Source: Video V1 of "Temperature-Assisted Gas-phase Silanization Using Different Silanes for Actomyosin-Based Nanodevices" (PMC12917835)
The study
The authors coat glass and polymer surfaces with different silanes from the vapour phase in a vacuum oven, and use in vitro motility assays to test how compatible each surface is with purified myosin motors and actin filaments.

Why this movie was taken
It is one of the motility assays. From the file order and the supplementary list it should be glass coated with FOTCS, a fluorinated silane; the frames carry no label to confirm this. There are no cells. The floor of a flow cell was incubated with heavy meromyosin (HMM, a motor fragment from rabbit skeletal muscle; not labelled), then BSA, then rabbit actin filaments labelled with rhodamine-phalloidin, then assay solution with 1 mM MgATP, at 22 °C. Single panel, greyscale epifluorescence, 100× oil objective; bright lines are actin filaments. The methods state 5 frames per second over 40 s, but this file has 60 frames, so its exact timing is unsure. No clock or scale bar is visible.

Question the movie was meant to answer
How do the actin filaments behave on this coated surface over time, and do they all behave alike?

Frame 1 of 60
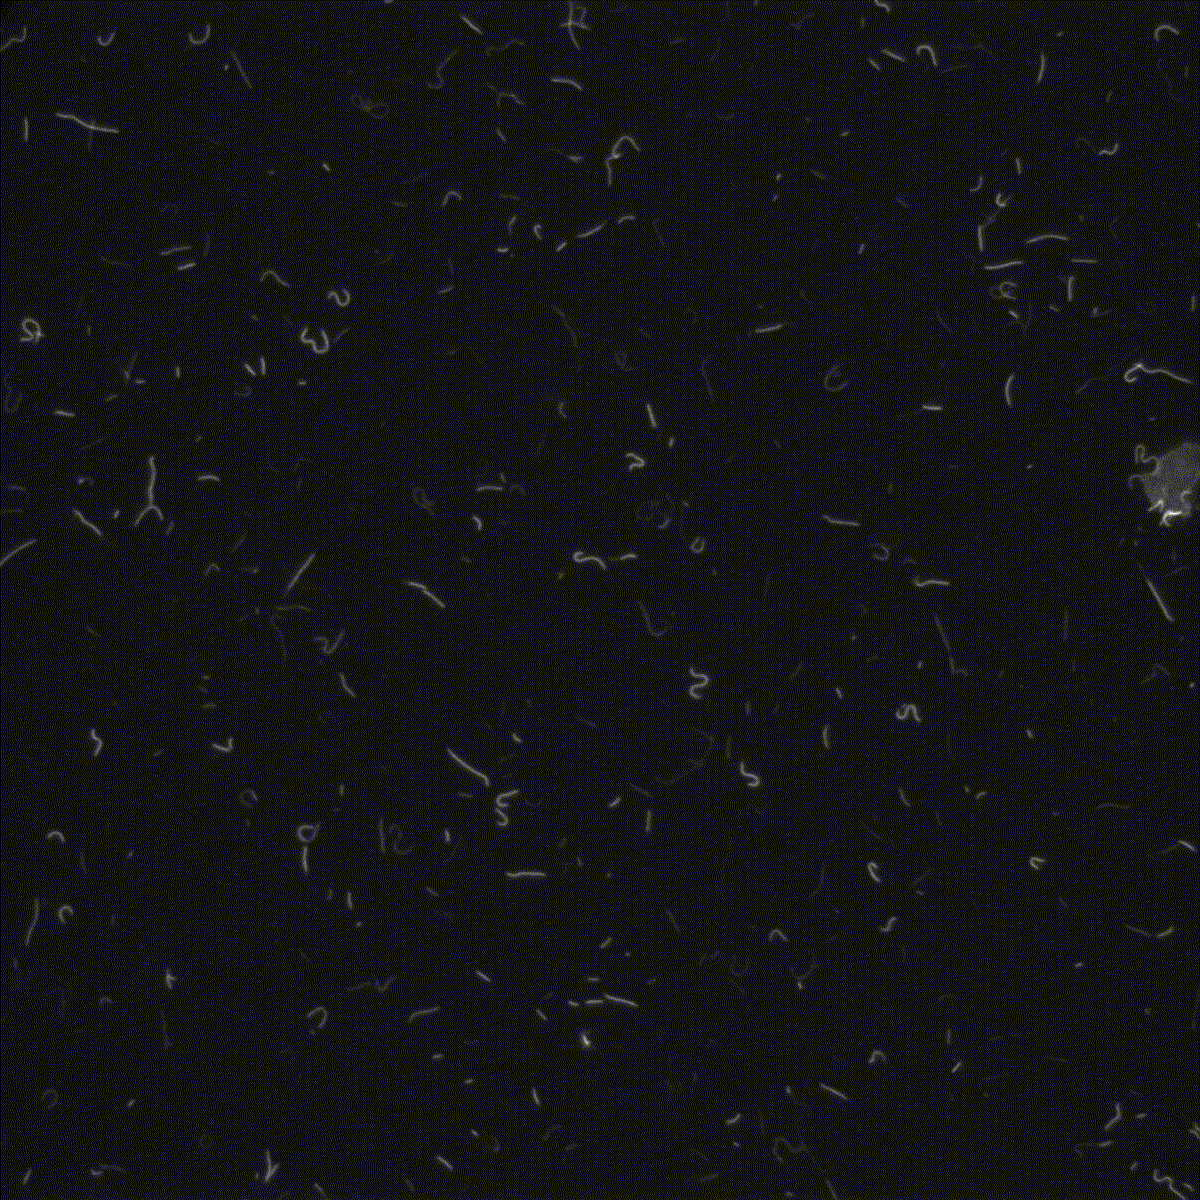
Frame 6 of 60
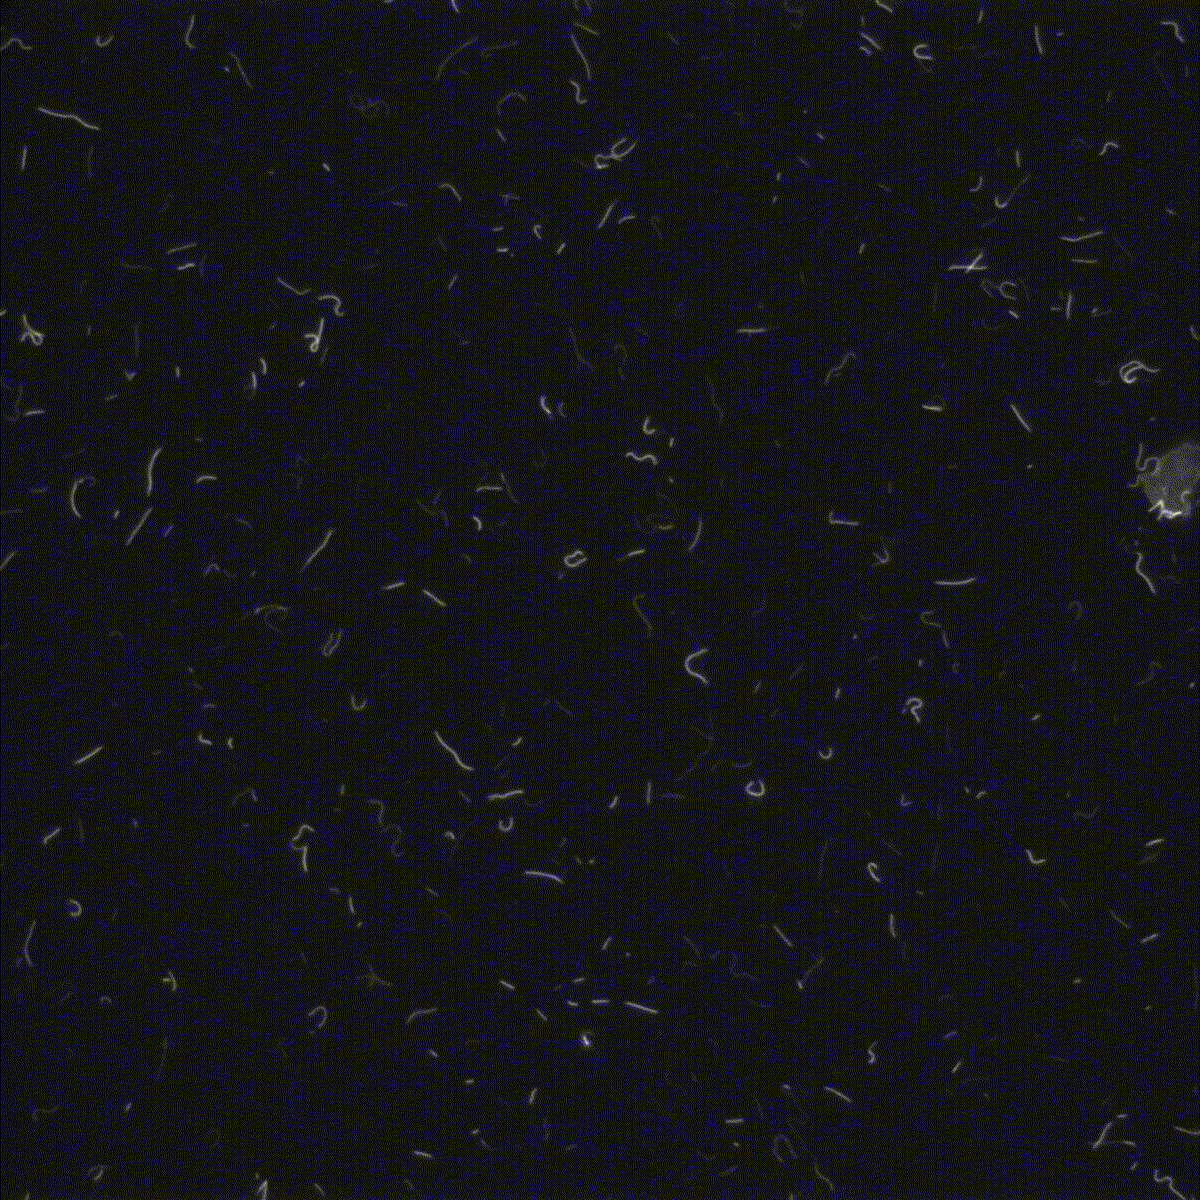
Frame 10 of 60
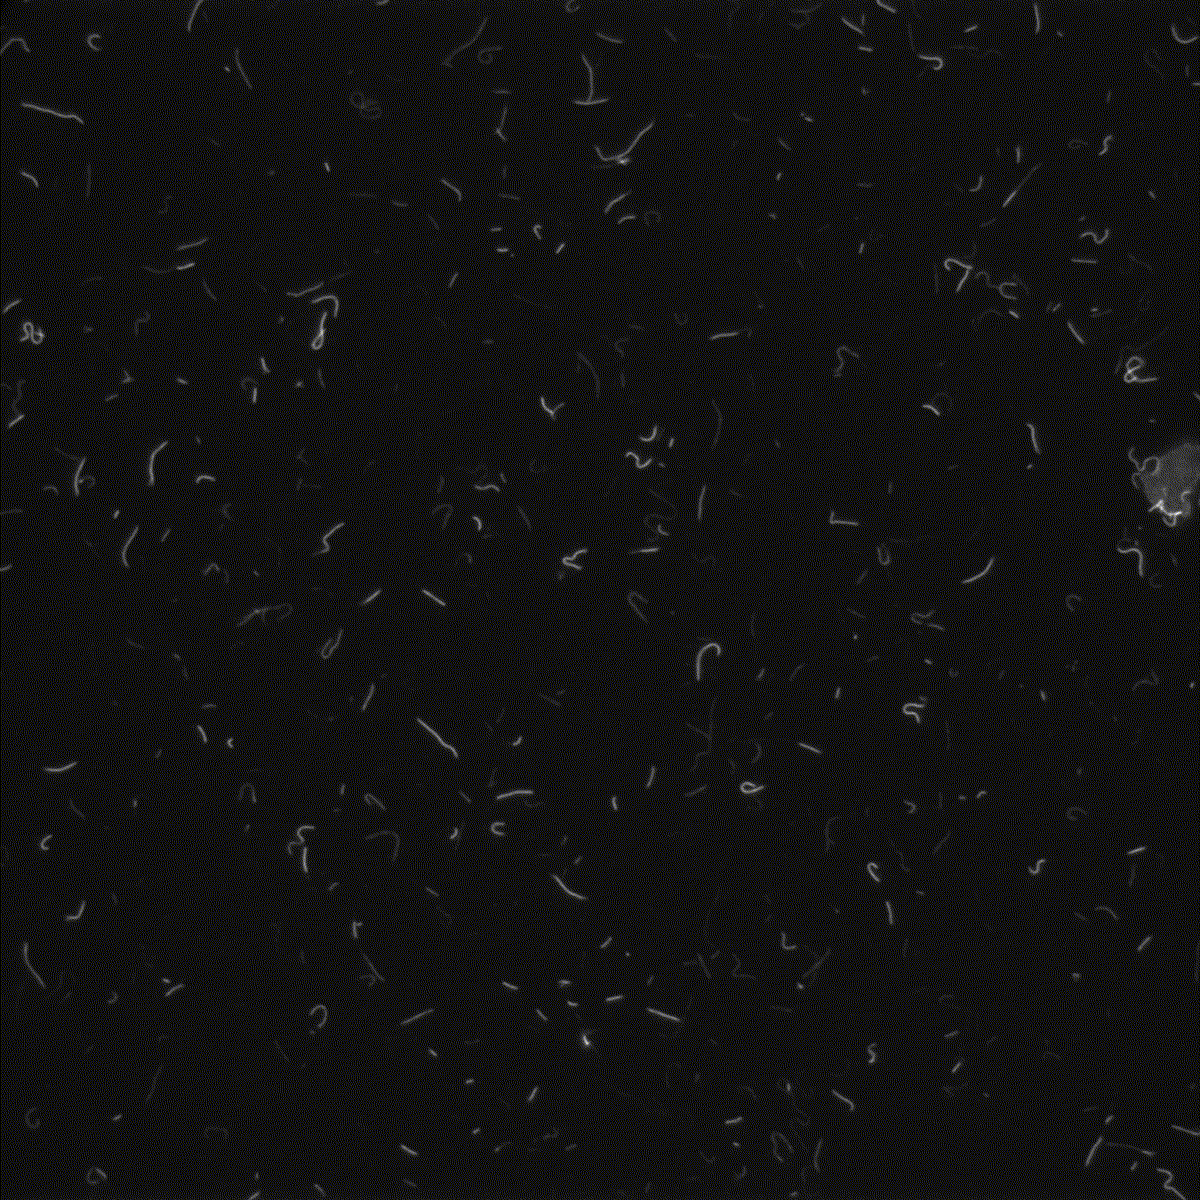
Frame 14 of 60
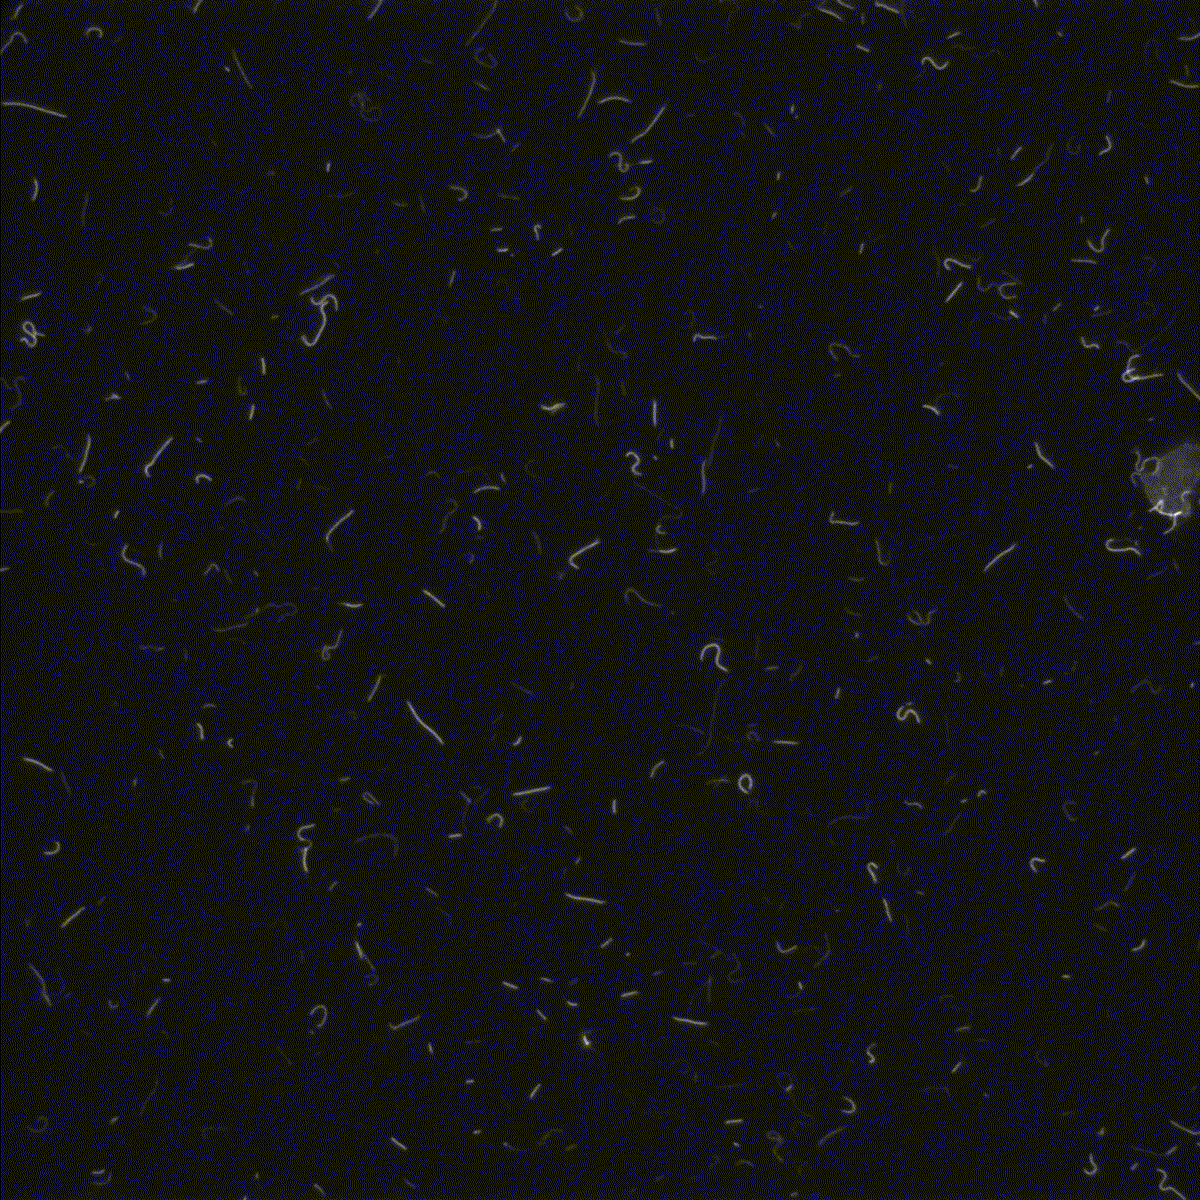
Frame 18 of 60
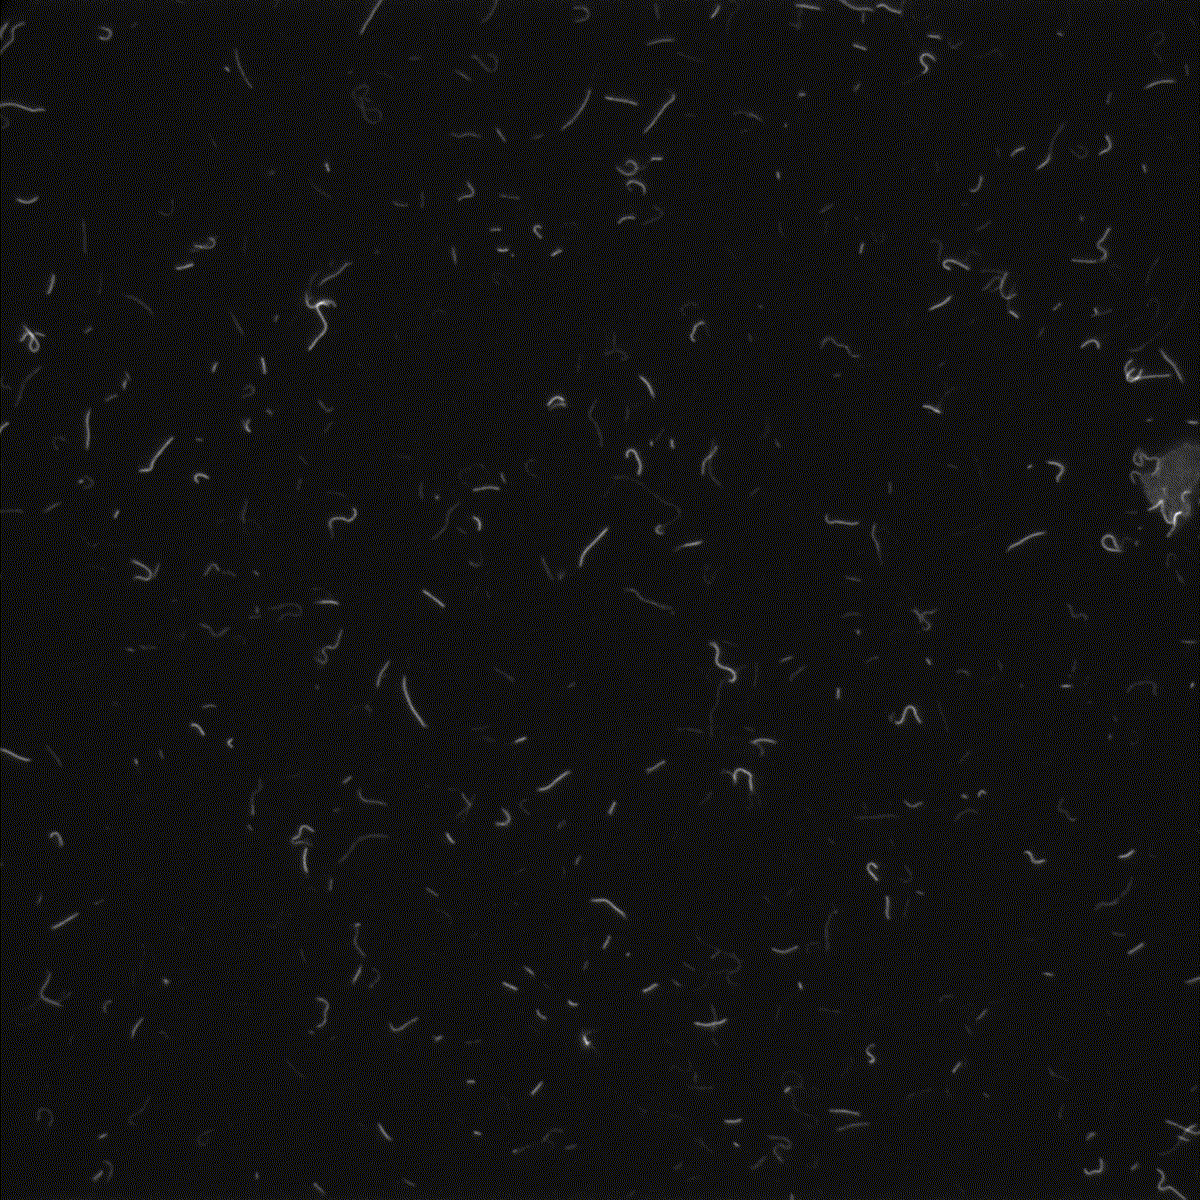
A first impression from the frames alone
Possible motor-driven break, or end-to-end parting, that leaves the fixed straight filament behind. In frame 1 the fixed straight filament looks longer, with a second piece continuing from its upper-left end at a slight kink. By frame 2 a notch shows between the pieces, by frame 4 there is a clear gap, and by frame 6 the outer piece has slid away while the other never moves again. Motor forces are known to fragment actin in motility assays, and a part-held filament pulled by working heads is a likely place to break. The notes treat the fixed filament as an independent stuck one and do not mention this parting. Two filaments lying end to end at the start, one sliding off, is equally possible because there is no earlier frame.

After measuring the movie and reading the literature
Moving filament leaves a stuck one; break unseen
A gliding actin filament that looks joined to a stuck one when the movie starts already has its own free end beside it, so the movie shows two filaments parting, and any break would have had to happen before filming began.

The decisive test, frames before the recording starts, cannot be run. What can be tested is whether the movie itself shows a stuck actin filament being snapped by motors. It does not.

The parting is real, for this one pair. A bright piece touching the upper-left end of a stuck filament in frame 1 glides off, with a clear gap by frames 3-4. But the pair is not shown to be whole in frame 1. Subtracting the stuck filament's own image leaves a piece with a complete tapered tail, shaped as in frames 2-3 when it is free, and retreating about 4 px per frame from the start. The two ends sit side by side, 3.4 px apart. Brightness is conserved, so there is neither overlap nor bridge. A single curve fits nearly as well overall, but only by folding back on itself with negative light at the joint.

A break just before frame 1 remains possible. Three measurements lean that way: matched brightness per length, equalled by 5% of random pairs; slower gliding at first; and contact exactly at the tip. Others make it unlikely. Filaments meet and part constantly: 225 splits in 59 frame steps, including this one. Breaking is one-way, yet the reversed movie gives 222. With a largely stationary partner the counts are 15 and 12, a chance-sized difference. The detector finds 51 of 60 artificial breaks, 35 under a strict filter; by eye, none of the 27 real events passing that filter looks like a break. Rare breaks, or breaks into very small pieces, could still be missed.

One event with known history shows how the illusion arises. At (491,134) a separate filament crosses a stuck one's tip over frames 9-15 and leaves; its last contact frame looks like a kinked filament about to snap.

Only one of four other movies was usable. In si_006 splits again match their reverse (266 and 281), and of 19 long-history events none is a clear break, though about three are too small to judge.

The paper's motility figures plot speed and motile fraction, and its text attributes stuck filaments to dead heads; I found no mention of breaking. Motor-driven breakage in this assay is published, nearest in PMC4995457, where intact filaments are watched breaking. Best reading: a gliding filament clearing a stuck neighbour, about 85%. Why the neighbour is stuck was not tested. Nothing is left as new.

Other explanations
1. Break during frames 1-4: under 3%. A free, offset tail and conserved brightness are present in frame 1.
2. Break, or parting of end-joined filaments, shortly before frame 1: about 12%. For: tip contact, matched brightness, slow start, known motor-driven breakage. Against: sideways step, already moving, 0 clear breaks among 27 strict candidates with 58% detection (35 of 60), against 3.8 contact partings per frame step. Not excluded: the test covers 50-px filaments cut in half and would miss rare or very small breaks.
3. Display, codec or splice artefact: under 1%. Both pieces persist and move smoothly; the median level is constant and the checkerboard pattern was smoothed out.

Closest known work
Nearest: PMC4995457 (opened): in an HMM motility assay filaments break stochastically after ATP; tug-of-war against a dead head is one listed mechanism, but most breaks followed leading-tip slowing, a bend and a bright kink. Same: actin on surface-bound HMM. Differs: there intact filaments are seen breaking; here no intact state, stall or bright kink is recorded. Left as new: nothing.
PMC7948409 (opened): filament number rises with time from myosin forces even without gelsolin; population counts.
PMC6494787 (opened): dead heads act as obstacles to sliding, a likely reason for the stuck piece; the passages read describe no parting.
PMC9719553 (opened): over 95% of microtubule breaks in a kinesin assay follow pinning; different filament and motor.
PMC3545444 (abstract only): myosin filaments fragment membrane-bound actin.

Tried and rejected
Brightness per length as proof of common origin: depends on how length is measured (3% or about 10% apart). Straightening of the fixed piece at frames 6-7 as recoil: it returns to 38-39 degrees at frames 12-14. Two-filament fits of frames 2-3 were unreliable (frame 3 did not converge), so those frames rest on template subtraction. First run of the other-movie search gave no output; repeated. (303,845), a held filament touched by another for about 50 frames: in frames 10-22 the upper filament's end swings free, so it was read as separate, though its history before frame 1 is also unseen. My first draft counted si_004 as a repeat and mislabelled the movies; duplicate frames rule si_004 out.

